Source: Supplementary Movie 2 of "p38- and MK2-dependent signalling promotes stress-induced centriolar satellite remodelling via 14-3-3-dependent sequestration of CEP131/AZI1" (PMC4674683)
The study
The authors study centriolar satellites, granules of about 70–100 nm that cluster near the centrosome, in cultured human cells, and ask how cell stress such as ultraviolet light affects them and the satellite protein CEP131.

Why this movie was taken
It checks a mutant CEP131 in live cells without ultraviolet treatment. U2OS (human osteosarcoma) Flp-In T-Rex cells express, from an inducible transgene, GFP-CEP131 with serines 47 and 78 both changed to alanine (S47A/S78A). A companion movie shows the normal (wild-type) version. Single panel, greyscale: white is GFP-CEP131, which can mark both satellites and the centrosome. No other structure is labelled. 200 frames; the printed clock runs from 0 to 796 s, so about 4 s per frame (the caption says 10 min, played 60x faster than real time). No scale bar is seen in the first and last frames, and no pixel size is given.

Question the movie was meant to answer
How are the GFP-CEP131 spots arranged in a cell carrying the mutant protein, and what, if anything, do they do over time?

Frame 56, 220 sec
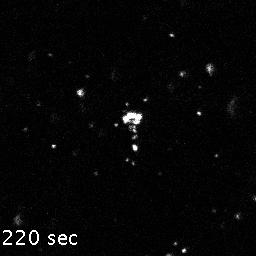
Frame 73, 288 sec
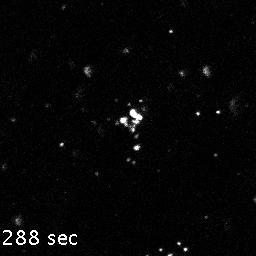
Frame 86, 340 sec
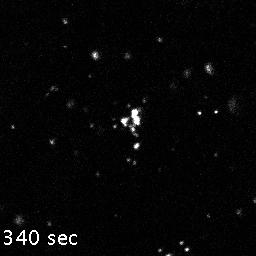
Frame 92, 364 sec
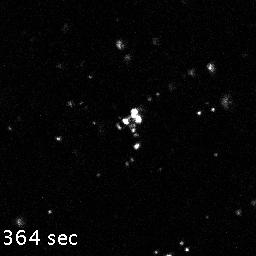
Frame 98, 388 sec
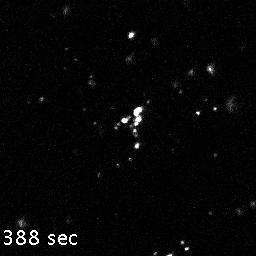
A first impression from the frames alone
Two separated aggregates shift by a similar vector as the cluster splits. Seen: between about 280 and 292 s two hazy aggregates, well apart from each other, shift in nearly the same direction by similar amounts. In the same seconds the arched cluster breaks into a lobe and a tilted pair. Granules on the opposite side and the large granule below hardly move, so this is not cell or stage drift. Inference: independent motor hops would rarely match in time, direction and size. A regional mechanical event is more likely, such as sliding or pivoting of a microtubule array, rotation of the centrosome, or a moving nucleus or organelle pushing part of the cytoplasm. If so, some of the 'hops' in this movie are movements of tracks rather than of satellites.

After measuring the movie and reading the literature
Two look-alike satellite jumps, probably separate hops
In one cell, two glowing protein granules jumped in similar directions at about the same time, but they started and stopped at different times, most neighbours hardly moved, and such matches occur about as often by chance, so nothing larger needs to have pushed them.

What cannot be tested comes first: nothing but GFP-CEP131 is labelled and frames are 4 s apart, so no cause of these movements can be shown. The case is one event in one cell.

The shifts are real. Between frames 70 and 73 two hazy spots, about 50 px apart, moved up and to the right by about 22 and 28 px, about 12 degrees apart in direction. The field did not drift (0.35 px or less per frame).

They were not simultaneous. The upper spot was leaving by frame 70 and had stopped by 72; the left one set off after 71 and stopped at 73. They share one interval. In the cluster, one bright component moved about 5 px between 72 and 73, while the one at its left moved 0.3 px and those below 1.2 px or less. The arch opened because one component slid out of line.

The left 'aggregate' resolves into two spots in frame 71. One leaves; a spot persists where they had been. A small granule 4-5 px from the path was in place at frame 75 (1.2 px), which does not fit a push on that region, although depth is unknown.

Some results go the other way. A small granule at (62,76) also went up 8.6 px in 71-72, and the upper-left region as a whole shifted most in 72-73: mean 1.09 px, median 0.46, reversed at the next frame. The mean rests on 4 of 18 granules, one a mislink. The median is about 3% of the left mover's step.

How often do such matches arise? A two-step hop detector found 109 runs and 4 matched pairs, this one among them; shuffled times gave 3.2 (P=0.40). With the cluster excluded it was 4 against 2.6 (P=0.25), and with tighter matching 3 against 1.4 (P=0.17), at least one pair arising in 77% of shuffles. The wild-type movie gave no excess. So the coincidence is not rare, although these tests could not detect a single special event.

Later the partners part. The left granule hops at 80-82 and 89-90, while the upper one shifts 2 px or less each time.

The best reading, at about 80%, is ordinary stop-and-go movement with one dissociation. The paper describes these in general terms for both movies, and PMC3887133 had shown the same protein hopping along labelled microtubules in both directions. Motor transport here is inference. One shared moving track in frames 71-72 remains possible (about 6%); labelled microtubules at 1 s or faster would decide.

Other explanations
1. Regional mechanical event (microtubule array, centrosome, nucleus or organelle): about 7%. For: similar vectors; regional shift at 72-73, largest of 11 intervals. Against: median of that shift is 0.46 px, about 3% of the left mover's step, and reverses at the next frame; it falls after the upper spot had stopped; a spot stays behind at the left; only one cluster component moves far. Depth is unknown, so projected neighbours may lie in other planes.

2. Two satellites on one moving microtubule or common carrier, too thin to move neighbours: about 6%. For: similar angle and length, shared 71-72 interval. Against: staggered start and stop; separate later hops (2 of 2). Not excluded.

3. Independent hops along roughly parallel tracks: part of the best explanation. Would explain the shared direction; untested without a microtubule label.

4. Artefact or wrong identity link: about 7%. For: the upper spot is dim (LoG peak 12-31, noise sd about 0.85) and brightens in its hop, so may also move in depth; the left fission could be two granules that merely overlapped. Against: global shift 0.35 px or less; intermediate positions are visible in frame 72.

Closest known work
Nearest: PMC3887133 (opened, passages). Azi1-GFP (CEP131) in NIH-3T3 cells moves along Map4-RFP microtubules in saltatory runs averaging 3.4 um (1.3-10.2 um), with long pauses, towards and away from the centrosome. Same protein and kind of motion; differs in cell type, wild-type protein and labelled microtubules. Left as new here: nothing beyond one chance-compatible overlap of two hops.

PMC4674683 (opened, source): fusion, dissociation and step-wise transport in this movie; paired hops not discussed.

PMC5219025 (opened, passages): review; satellites move about the centrosome, in part by dynein.

PMC13015778 (opened, passages): organelles co-migrating with moving microtubules, mainly nuclei in neurons; nearest relative of the reading not supported here.

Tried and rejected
Frame-to-frame linking missed the left mover at its fission, so its null result (1 pair, null 1.1) was set aside for a two-step detector that recovers the pair. That detector makes some false runs, for example two in the cluster at frames 72-74, so it was repeated with the cluster excluded (97 runs). Cluster orientation by second moments was uninformative (aspect 1.0-1.4). The drop in cluster correlation at 72-73 (0.861, median 0.979) is real but six other intervals drop further.

